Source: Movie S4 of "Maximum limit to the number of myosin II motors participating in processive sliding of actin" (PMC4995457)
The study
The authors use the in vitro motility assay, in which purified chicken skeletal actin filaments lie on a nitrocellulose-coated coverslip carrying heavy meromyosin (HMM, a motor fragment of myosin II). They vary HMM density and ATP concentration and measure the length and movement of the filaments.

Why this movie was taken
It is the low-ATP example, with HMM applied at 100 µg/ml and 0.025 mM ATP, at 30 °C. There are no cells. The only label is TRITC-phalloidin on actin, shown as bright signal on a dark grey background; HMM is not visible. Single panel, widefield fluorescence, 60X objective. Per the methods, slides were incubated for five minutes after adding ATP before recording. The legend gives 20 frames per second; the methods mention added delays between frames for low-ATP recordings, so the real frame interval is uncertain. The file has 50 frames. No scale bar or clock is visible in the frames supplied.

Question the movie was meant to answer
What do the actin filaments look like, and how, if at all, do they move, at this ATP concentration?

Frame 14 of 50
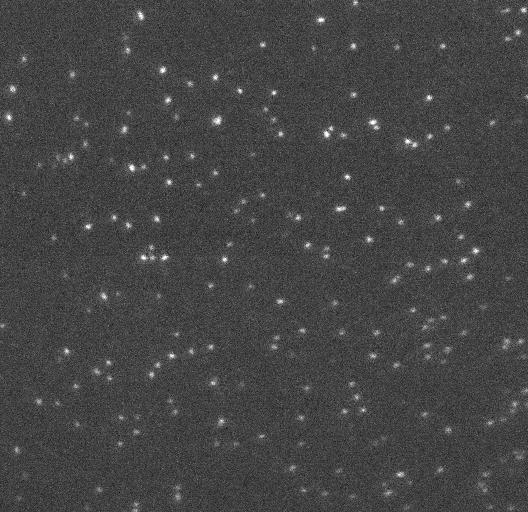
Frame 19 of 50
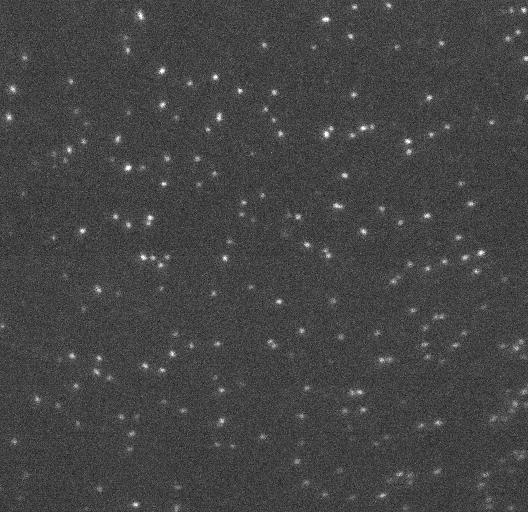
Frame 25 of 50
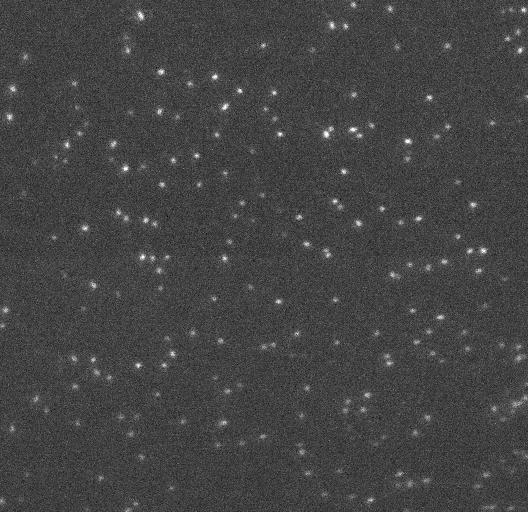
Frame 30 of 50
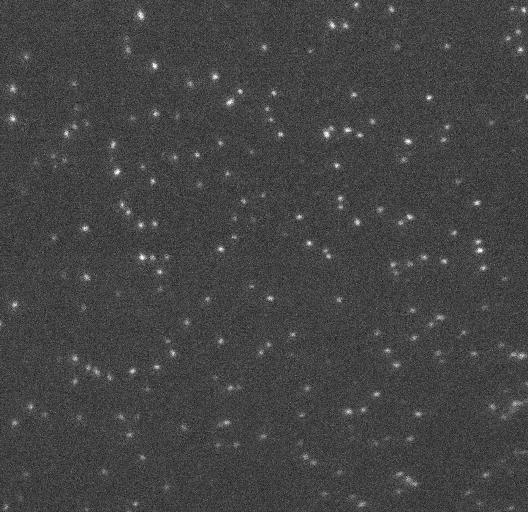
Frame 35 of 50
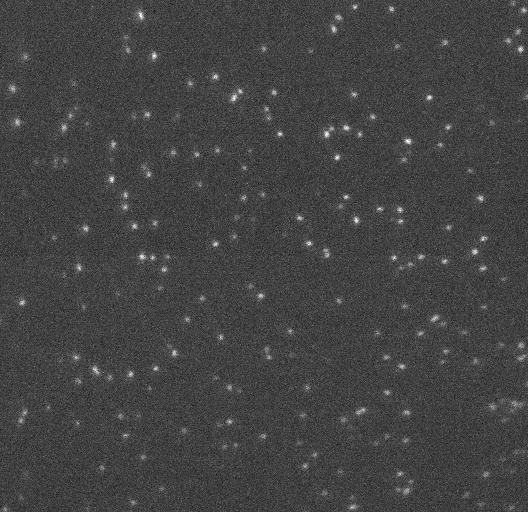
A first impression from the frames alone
A gliding fragment slips back by just under a spot-width, then stays arrested. In the frames this fragment glides outward to about frames 20 to 22, moves back along roughly the same line over about frames 22 to 25, and then hardly moves to the end. Stationary pieces nearby do not shift with it, so this is not drift. The step is small but lasts many frames, so it is unlikely to be centroid noise. Established: a myosin head can stretch only over tens of nanometres, well below a diffraction-limited spot. Inference: simple elastic recoil on one head looks too small. A brief release and recapture further back, or a swing of a fragment pivoting on one end, fits better.

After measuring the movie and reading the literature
Actin fragment turns back, then is held
One short actin fragment pushed by myosin glides out, appears to swing round, moves back by about one spot width and is then held; many other fragments also turn back, and only 3 of 53 that stopped had first overrun their resting place, so turning back is not a usual step before stopping.

Three things cannot be tested here. Filament polarity is not labelled, so a true reversal of heading cannot be told from sliding backward. The motors are invisible, so the holding site is unknown. And arrests were not compared with a shuffled chance rate.

What is seen is this. One short actin fragment glides left, pauses at frames 20-22, moves back about 5.2 pixels by frame 26, roughly a spot width, and stays there to frame 50. Thirty stationary spots hardly moved meanwhile, and no second fragment arrives to shift the brightness. The first reader's observation is confirmed.

The best reading is a tight hairpin turn and capture, about 70% likely for this fragment. The long axis of its spot lies along the path on the way out, is side-on at frames 21-22, and swings back into line on return. The return takes about four frames at gliding speed, too slow and too far for recoil of one head. Against this, the out and back paths lie within about a pixel, as sliding back would give, and the ends are not resolved. So release and recapture further back keeps about 18%, and a pinned swing about 10%.

Other fragments also turn back: 45 of 206 tracks with one tracker, 34 of 204 with another. In 26 brighter cases the mean elongation along the path falls from about 0.6 to near zero just after the turn and rises again. The dip is uneven, 0.43 at the turn itself and 0.36 four frames later, and being a mean it does not show how many turned side-on. In Movie S1, 2 of 7 candidates shown are clear hairpins by eye. Candidates in S2 and S3 were counted but not checked. They are commoner per distance here than in the 2 mM ATP movies, but length, density, sampling and tracker limits differ, so ATP is not shown to matter.

The suggested link to arrest is not supported: only 3 of 53 arrests, the target included, had overrun the resting place by more than a pixel. That the pairing here is chance is inference. While held, the axis seems to keep turning, but the spot is fading.

The source paper does not describe reversals in the text read or in Figs 3, 4, 6 and 7; Figs 1, 2, 5 and 8 were not opened. U-turns of HMM-driven actin are known, as are pauses on strongly bound motors. The event is real but ordinary.

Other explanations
Release and backward diffusion along the axis, then recapture (first reader's first option): about 18%. For: nearly retraced path, methylcellulose, axial Brownian motion reported at HMM <25 ug/ml. Against: side-on phase, progressive 3-4 frame return. Swing of a fragment pinned at one end (first reader's second option) as the whole story: about 10%; a swing could cover about one fragment length, and axis drift in the hold fits, but the centre moves nearly in a line and its axis ends along that line; it overlaps with the favoured reading. Elastic recoil, drift, merging, centroid noise: together about 2% (head compliance is established knowledge).

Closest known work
Nearest opened: PMC3413815 (passages), a review of HMM-driven actin in channels that treats filament U-turns and the width (<300 nm) that prevents them. Same: sliding filaments can turn back in a small space. Left as new: only that sub-micron fragments at 0.025 mM ATP do so on about their own length, seen in one movie. PMC5524339 (passages): pauses when a strongly binding mutant myosin is mixed in; no reversal in the passages read. PMC12056559 (passages): simulated pinned filaments rotate or beat; stays pinned. PMC9719553 (abstract only): leading-tip pinning and bending of microtubules. PMC6494787 (abstract; keyword search gave no match): dead heads compromise motility.

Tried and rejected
Rejected: drift (30 stationary spots), merging, duplicate frames, centroid noise, and backward step as a usual prelude to arrest (3 of 53). Not settled: axis turning during the hold (one fading spot), sense of rotation (the frame 20-21 jump fits either way), frame interval, pixel size. Counts depend on the tracker: 45 of 206 tracks with the spot-fit tracker, 34 of 204 with the threshold tracker; weak ones may be linking errors.

